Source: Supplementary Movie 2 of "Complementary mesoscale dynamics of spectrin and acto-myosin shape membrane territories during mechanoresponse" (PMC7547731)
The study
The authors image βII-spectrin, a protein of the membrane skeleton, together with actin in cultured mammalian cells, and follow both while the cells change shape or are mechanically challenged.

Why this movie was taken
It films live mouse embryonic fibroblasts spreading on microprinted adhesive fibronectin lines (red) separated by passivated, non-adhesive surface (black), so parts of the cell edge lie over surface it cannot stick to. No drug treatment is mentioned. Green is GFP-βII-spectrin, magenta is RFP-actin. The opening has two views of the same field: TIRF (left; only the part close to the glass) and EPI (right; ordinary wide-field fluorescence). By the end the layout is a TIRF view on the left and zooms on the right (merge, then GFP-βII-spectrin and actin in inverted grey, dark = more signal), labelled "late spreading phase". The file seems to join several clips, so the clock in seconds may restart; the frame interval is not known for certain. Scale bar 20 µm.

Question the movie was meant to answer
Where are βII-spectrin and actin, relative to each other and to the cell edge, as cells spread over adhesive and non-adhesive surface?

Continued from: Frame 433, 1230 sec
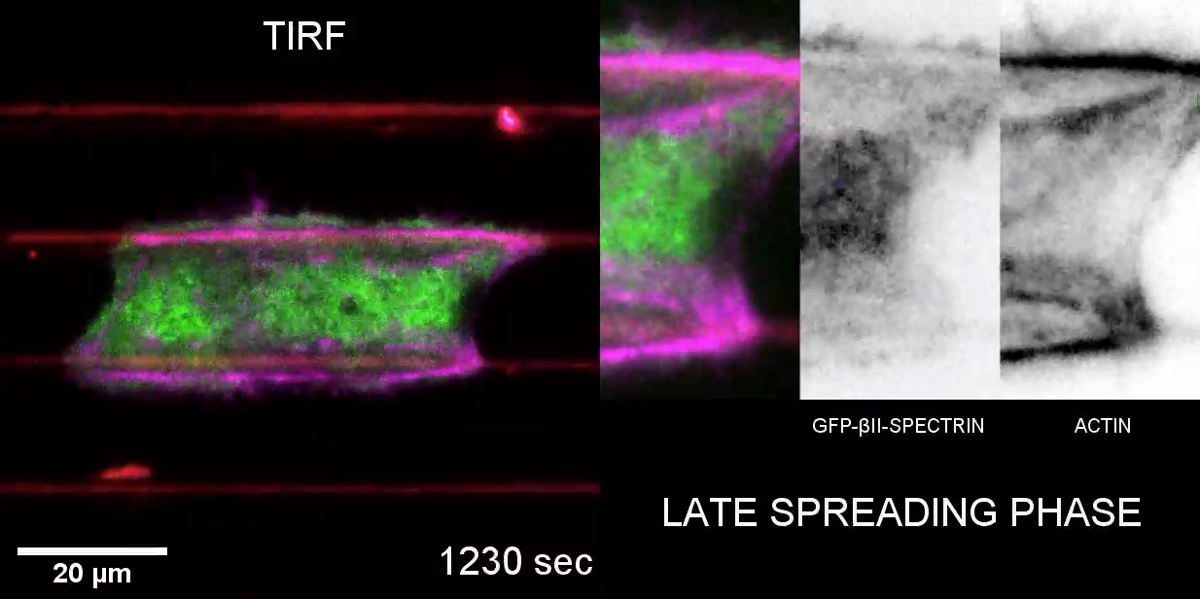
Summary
Spreading fibroblasts combine actin-driven protrusion, anchorage on fibronectin and inward tension, while a spectrin cortex occupies ground behind the leading actin. In the first cell followed (0–868 s), spectrin-poor actin sheets cross non-adhesive gaps, gaining the top line by about 160–200 s and the fourth by about 250 s. βII-spectrin half-fills each line only 30–40 s later. Sheets over gaps often withdraw, leaving inward arcs, but the spectrin cortex behind them mostly stays; later the top bridge narrows while short-lived protrusions come and go. Myosin and integrins probably supply the tension and anchorage, but neither is imaged.

A different cell, in late spreading (clock restarted, 0–1230 s), changes outline less. Actin gathers into bundles along the lines and at their tips, and along the curved edge. That edge creeps outward, several times more slowly after about 570 s. βII-spectrin remains dense over the gap, advancing behind the edge until about 960 s. By 1230 s the lower tip has condensed into an actin wedge with little spectrin.

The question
The movie answers this partly. Actin leads at protruding edges over both surfaces, and βII-spectrin lies behind: the first cell at 0 s shows a spectrin-poor actin rim, and by about 300 s spectrin covers the new bridge and fourth line, lying close to curved and anchored edges once the actin rims shrink. In late spreading, spectrin is densest over the non-adhesive gap and actin along the lines and tips; dense spectrin lies within 1 µm of most of the curved edge at 0 s but ends roughly 1.5–3 µm behind it at 680 s. Segregation is relative, since spectrin also crosses lines in the first cell. Cells in Supplementary Movie 1, spreading without printed lines, show the same spectrin-poor actin rim, including one labelled blebbistatin, so this order does not need gaps and may not need myosin II. Few cells, TIRF's sensitivity to membrane height, bleaching and no perturbation in this movie leave cause and generality open.

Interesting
1. βII-spectrin enters new protrusions after actin, on both bridges and on the third-line process (518–714 s), and thins at that process's end when actin returns there (after about 800 s). Spectrin may need actin to become less dynamic before it binds. The order is fairly certain, the mechanism is not. Photobleaching or photoconverting spectrin behind the edge would separate flow from new assembly; Arp2/3 inhibition would test dependence on actin.

2. Spectrin is sparse in late actin bundles yet builds up in the wedge between them, and falls in the lower tip as actin condenses (1130–1230 s). Bundling or tension might exclude it, or the bundles might simply occupy the TIRF zone. I am moderately sure of the pattern. Inhibiting myosin, then washing out, should show whether spectrin enters and leaves; super-resolution would test true exclusion.

3. Round spectrin-poor holes appear in both cells. In the first, two of about 2.5–3 µm lose both spectrin and actin in TIRF but hardly in EPI (476 s), and one begins as a remnant of the dark band where the sheet arched, so they are probably membrane lifted from the glass rather than breaks in the cortex. In the second, one grows to about 1.8 µm by 1230 s with actin also reduced, but there is no EPI view, so its cause is a guess. A membrane marker in TIRF, or interference imaging of membrane height, would settle this.

